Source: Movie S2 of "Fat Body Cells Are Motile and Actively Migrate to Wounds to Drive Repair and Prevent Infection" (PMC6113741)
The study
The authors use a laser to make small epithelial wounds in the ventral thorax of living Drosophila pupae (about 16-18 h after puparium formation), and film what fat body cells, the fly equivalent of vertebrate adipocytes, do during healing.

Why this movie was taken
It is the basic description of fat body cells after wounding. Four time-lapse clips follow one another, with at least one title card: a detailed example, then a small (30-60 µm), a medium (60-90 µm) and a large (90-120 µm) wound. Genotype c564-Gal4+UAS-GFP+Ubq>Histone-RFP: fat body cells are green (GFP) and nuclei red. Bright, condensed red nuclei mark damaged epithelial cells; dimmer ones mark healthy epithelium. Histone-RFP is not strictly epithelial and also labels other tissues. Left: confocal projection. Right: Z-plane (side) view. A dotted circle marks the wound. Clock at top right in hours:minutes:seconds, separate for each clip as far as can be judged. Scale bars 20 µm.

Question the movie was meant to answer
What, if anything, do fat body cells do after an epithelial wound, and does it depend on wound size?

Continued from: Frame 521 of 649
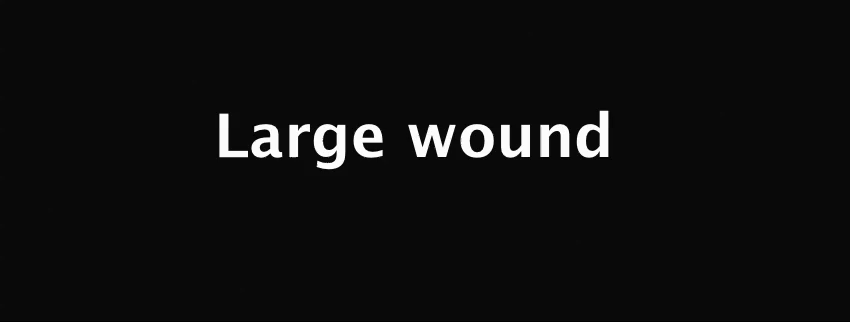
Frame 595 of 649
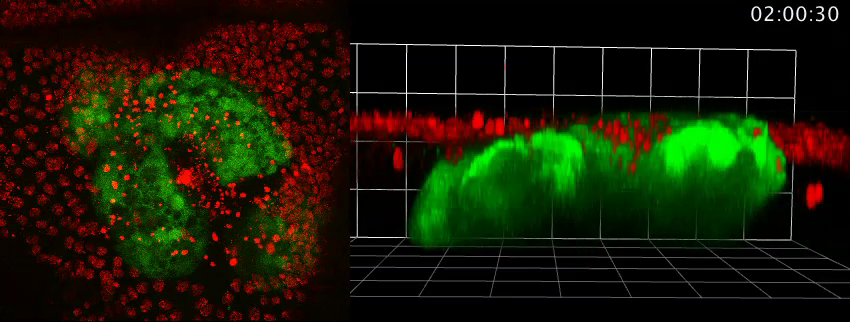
This large wound, roughly 120 µm across, recruits several fat body cells, but late. At 36 minutes only small GFP-positive cells, probably hemocytes, lie near the margin. The first fat body cell shows deep below at about 55 minutes and is just beneath the sheet at the wound edge by 1:08. It stays on that stretch of margin, easing about 15-20 µm inward and spreading into a crescent with its top at nuclear level, as if docking. Another shows faintly elsewhere on the margin from about 1:21, and one comes up quickly from beneath the wound between 1:54 and 2:00, sloping toward it. By 2:00 at least three, probably four, form a broken ring.

Arriving from different sides fits recruitment, and my estimate of three or more cells holds so far. If outflow did the pulling, a bigger hole should probably draw cells sooner, so the delay weakens that idea, unless fat body cells simply started far away. The first cell's stay at the margin for about 50 minutes, on a gap too wide to grip it, favours adhesion.

The centre stays uncovered. An RFP-bright clump, probably a debris-laden hemocyte or cluster, appears to move inward about 40 µm between 36 minutes and 1:21, then slows; cleanup may therefore begin before plugging.

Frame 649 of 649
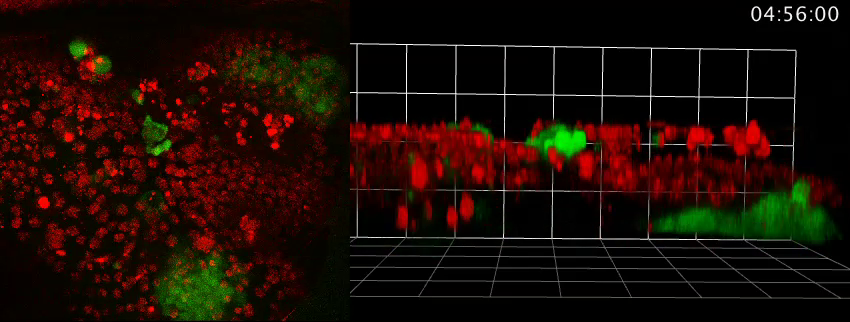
Several fat body cells complete a collar around the large wound, hold it while the epithelium closes, then leave, and the last one sheds pieces of itself. By 2:33 the ring is almost continuous, its flattened tops level with the epithelial nuclei. It largely holds until 2:59, while condensed nuclei stay in its uncovered centre, so the cells seal the edge rather than the whole gap. No single cell could be gripped by so wide a hole, so this favours adhesion to the margin, although the ring might wedge collectively.

By 3:25 the ring shrinks as nuclei close in from one side. From 3:38 the last contact pushes out blunt lobes at the level of the nuclei, and by 3:57 this narrow, lobed contact sits above a broad body. The lobes lengthen and bead, linked by thin necks at about 4:17-4:23, while the body sinks; by 4:30 the large cells lie roughly 10-15 µm below, and by 4:56 off to the sides beneath a largely nuclei-filled sheet.

The lobes stay behind in the epithelium as separate, rounded pieces by 4:36, so they are most likely fat body fragments torn off where the cell was still attached. Some then move outward pressed against RFP-bright clumps, probably debris-laden hemocytes carrying them; engulfment is not resolved. Other RFP-bright clumps persist, so cleanup is unfinished. Wound size thus appears to set how many cells join, but with very few examples.

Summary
Fat body cells act as mobile, reusable wound plugs: large, droplet-filled cells suspended in hemolymph reach damaged epithelium, hold there while it closes, then leave. In the detailed example (about 65 µm), one cell travels at roughly 4 µm/min, docks by about 25-35 minutes with its top level with the epithelial nuclei, and stays while neighbours move past. Its top narrows from about 1:53, is a thin peg by 2:25-2:33 and lies below a continuous nuclear layer by 2:41; by 3:25 the cells there are clear of the sheet.

In the small wound one cell docks by 23-37 minutes; its top shrinks from nearly 40 µm at 1:17 to about 5 µm by 1:55, with release imminent when the clip ends at 1:57. In the medium wound two cells converge: one reaches nuclear level from about 31 minutes, the other touches the sheet's underside by 1:43-1:51, and both are losing contact by about 3:03-3:59. In the large wound the first cell arrives at about 1:08, several form a near-continuous collar by 2:33, and they leave by 4:30-4:56, the last leaving fragments behind. RFP-bright clumps, probably debris-laden hemocytes, persist. Closure by the epithelium is known from other work; here it is inferred from nuclei.

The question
The movie answers the first part clearly: fat body cells approach, dock, stay and leave (frames 21-71, 127, 197-267; approach and plugging repeat in 313-423). Whether they move themselves is only partly answered here. Arrest amid moving neighbours (frames 127-157) favours local attachment, and arrival from different sides (49-57, 595) argues against a uniform current, but the movie has no motility marker, flow tracer or unwounded control. Other work supplies these: unwounded pupal fat body cells swim at about 3 µm/min in a random walk, neighbours move independently, and dominant-negative myosin II cuts their speed by 50-64% (PMC12148041). So movement and speed alone do not show recruitment; directed travel followed by arrest does.

Size dependence is also partly answered. One cell served the small wound, two approached the medium and at least three the large (frames 395, 489, 595-649). But the small wound (about 60 by 69 µm) was almost as large as the detailed example, the other sizes have one example each, and starting distances differed.

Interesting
1. The plug's apex narrows before its body leaves (frames 157-197, 381-421). Epithelial closure may squeeze out or unfasten the cell. Fairly confident of the order, not the cause. Delay closure in the epithelium alone, or reduce adhesion proteins in fat body alone, and time release.

2. Cells travel without visible lamellipodia, and one briefly tapers forward (frame 57). Swimming by contractile actomyosin waves at the cell rear is established for unwounded pupae (PMC12148041); how a wound would bias those waves and then stop them is not shown here. Fairly confident of swimming from other work, low confidence about steering. Image actin and myosin in cells that approach, dock and leave.

3. The last cell on the large wound puts out lobes at nuclear level that bead, separate and stay in the epithelium after its body sinks (frames 625-649), and tiny GFP specks also remain where the detailed plug withdrew (frames 197-267). Release probably tears off pieces still attached, implying strong adhesion. Fairly confident for the large wound, low for the specks. Use a fat-body-restricted membrane label with a separate hemocyte marker, film release at short intervals, and ask whether hemocytes clear the fragments.

